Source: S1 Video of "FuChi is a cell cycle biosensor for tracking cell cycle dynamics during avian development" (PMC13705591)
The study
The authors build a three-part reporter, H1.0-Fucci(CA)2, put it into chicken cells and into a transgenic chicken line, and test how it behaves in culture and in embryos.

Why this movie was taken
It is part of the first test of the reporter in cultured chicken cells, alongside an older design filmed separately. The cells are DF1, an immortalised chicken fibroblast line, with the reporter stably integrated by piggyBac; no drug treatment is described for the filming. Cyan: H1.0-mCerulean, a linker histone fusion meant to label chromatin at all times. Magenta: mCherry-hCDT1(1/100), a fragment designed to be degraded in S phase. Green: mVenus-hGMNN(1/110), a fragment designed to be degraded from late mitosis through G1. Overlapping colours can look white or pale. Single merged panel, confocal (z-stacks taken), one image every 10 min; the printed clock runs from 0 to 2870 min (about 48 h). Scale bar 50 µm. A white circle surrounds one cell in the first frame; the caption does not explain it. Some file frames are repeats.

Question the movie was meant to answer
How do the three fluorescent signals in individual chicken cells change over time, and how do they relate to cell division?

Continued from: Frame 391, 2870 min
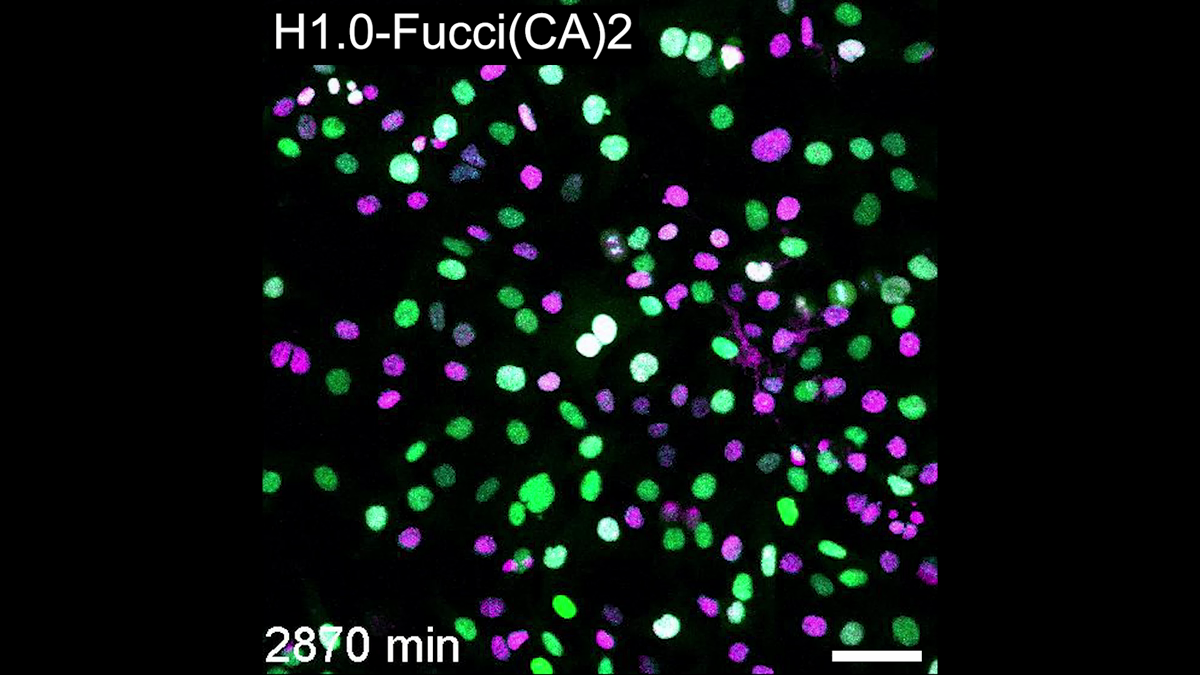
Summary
DF1 cells carry H1.0 on chromatin while their ubiquitin ligases destroy two fragments in turn. In other vertebrate cells, CRL4-Cdt2 removes the CDT1 fragment during replication, and APC/C-Cdh1 removes the geminin fragment from late mitosis through G1 (PMC10958192, PMC8155957). The unsynchronised cells run this order repeatedly over 48 h, and nuclei in view rise roughly tenfold, from about 20 to about 180. In the first circled cell CDT1 rises before mitosis, geminin fills the cell from 180 min, and it is almost gone when chromatin has separated at 210 min. Its two daughters enter S phase by about 500 min and divide at 1020 and 1140 min, so complete cycles of about 13.5 and 15.5 h are followed. Timed G1s in ordinary cells range from about 3 h to more than 6 h, and younger neighbours can enter S phase first. Geminin usually fills the cell for 20–40 min, probably after envelope breakdown, then vanishes around chromatin separation. A trio of nuclei sharing one cytoplasm holds CDT1 for about 600 min, divides without separating at 1900 min, again holds CDT1 for about 600 min, switches to geminin between 2510 and 2630 min, and is lost by 2820 min.

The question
The movie answers this clearly for signal order around division and partly for exact phase boundaries. CDT1 alone follows division, geminin alone comes next, both coexist before mitosis, and H1.0 stays on condensed chromatin. The circled cell at 2270–2320 min shows the exit: geminin spreads, a plate forms, chromatin separates, and CDT1-rich daughters appear, still paired at 2350 min. A neighbour loses geminin between 2370 and 2380 min. The opposite switch, without division, appears at 2250–2300 min. CDT1 returns gradually, over several hours before mitosis, so the S-to-G2 boundary is soft. S phase and ligase activity are inferred, since nothing independently marks replication. The merged, sometimes saturated panel also hides weak signals, and pale nuclei can mean G2 or a G1–S overlap.

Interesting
1. Multinucleate or lobed cells have unusually long G1s. The trio spent about 600 min with CDT1 in two successive cycles, a large lobed nucleus at lower left held it from at least 1840 to about 2600 min, and a small edge cluster held it for some 390 min to the end. In the trio, geminin began to build before CDT1 fell, and one nucleus lost CDT1 about 90 min after the rest. Abnormal ploidy may delay S entry, with replication starting nucleus by nucleus. Confidence is moderate for the delay, low for the cause. Fuse cells or block cytokinesis, then combine EdU with the reporter.

2. Some daughters emerge CDT1-rich and others mostly H1.0. In one pair at 2750–2800 min, much of the mother's CDT1 stayed in the cytoplasm and faded instead of returning to the nuclei; elsewhere, mothers may rebuild different amounts in G2. Confidence is moderate in the difference, low in its general cause. Quantify separate channels across sister pairs and single-copy clones, with an import marker.

3. The fibrous, extranuclear CDT1-channel signal swept in at 800 min, lodged against cells and never cycled. It is probably drifting debris, possibly autofluorescent, with moderate confidence. Image untransfected cells in the same channel, or photobleach it.

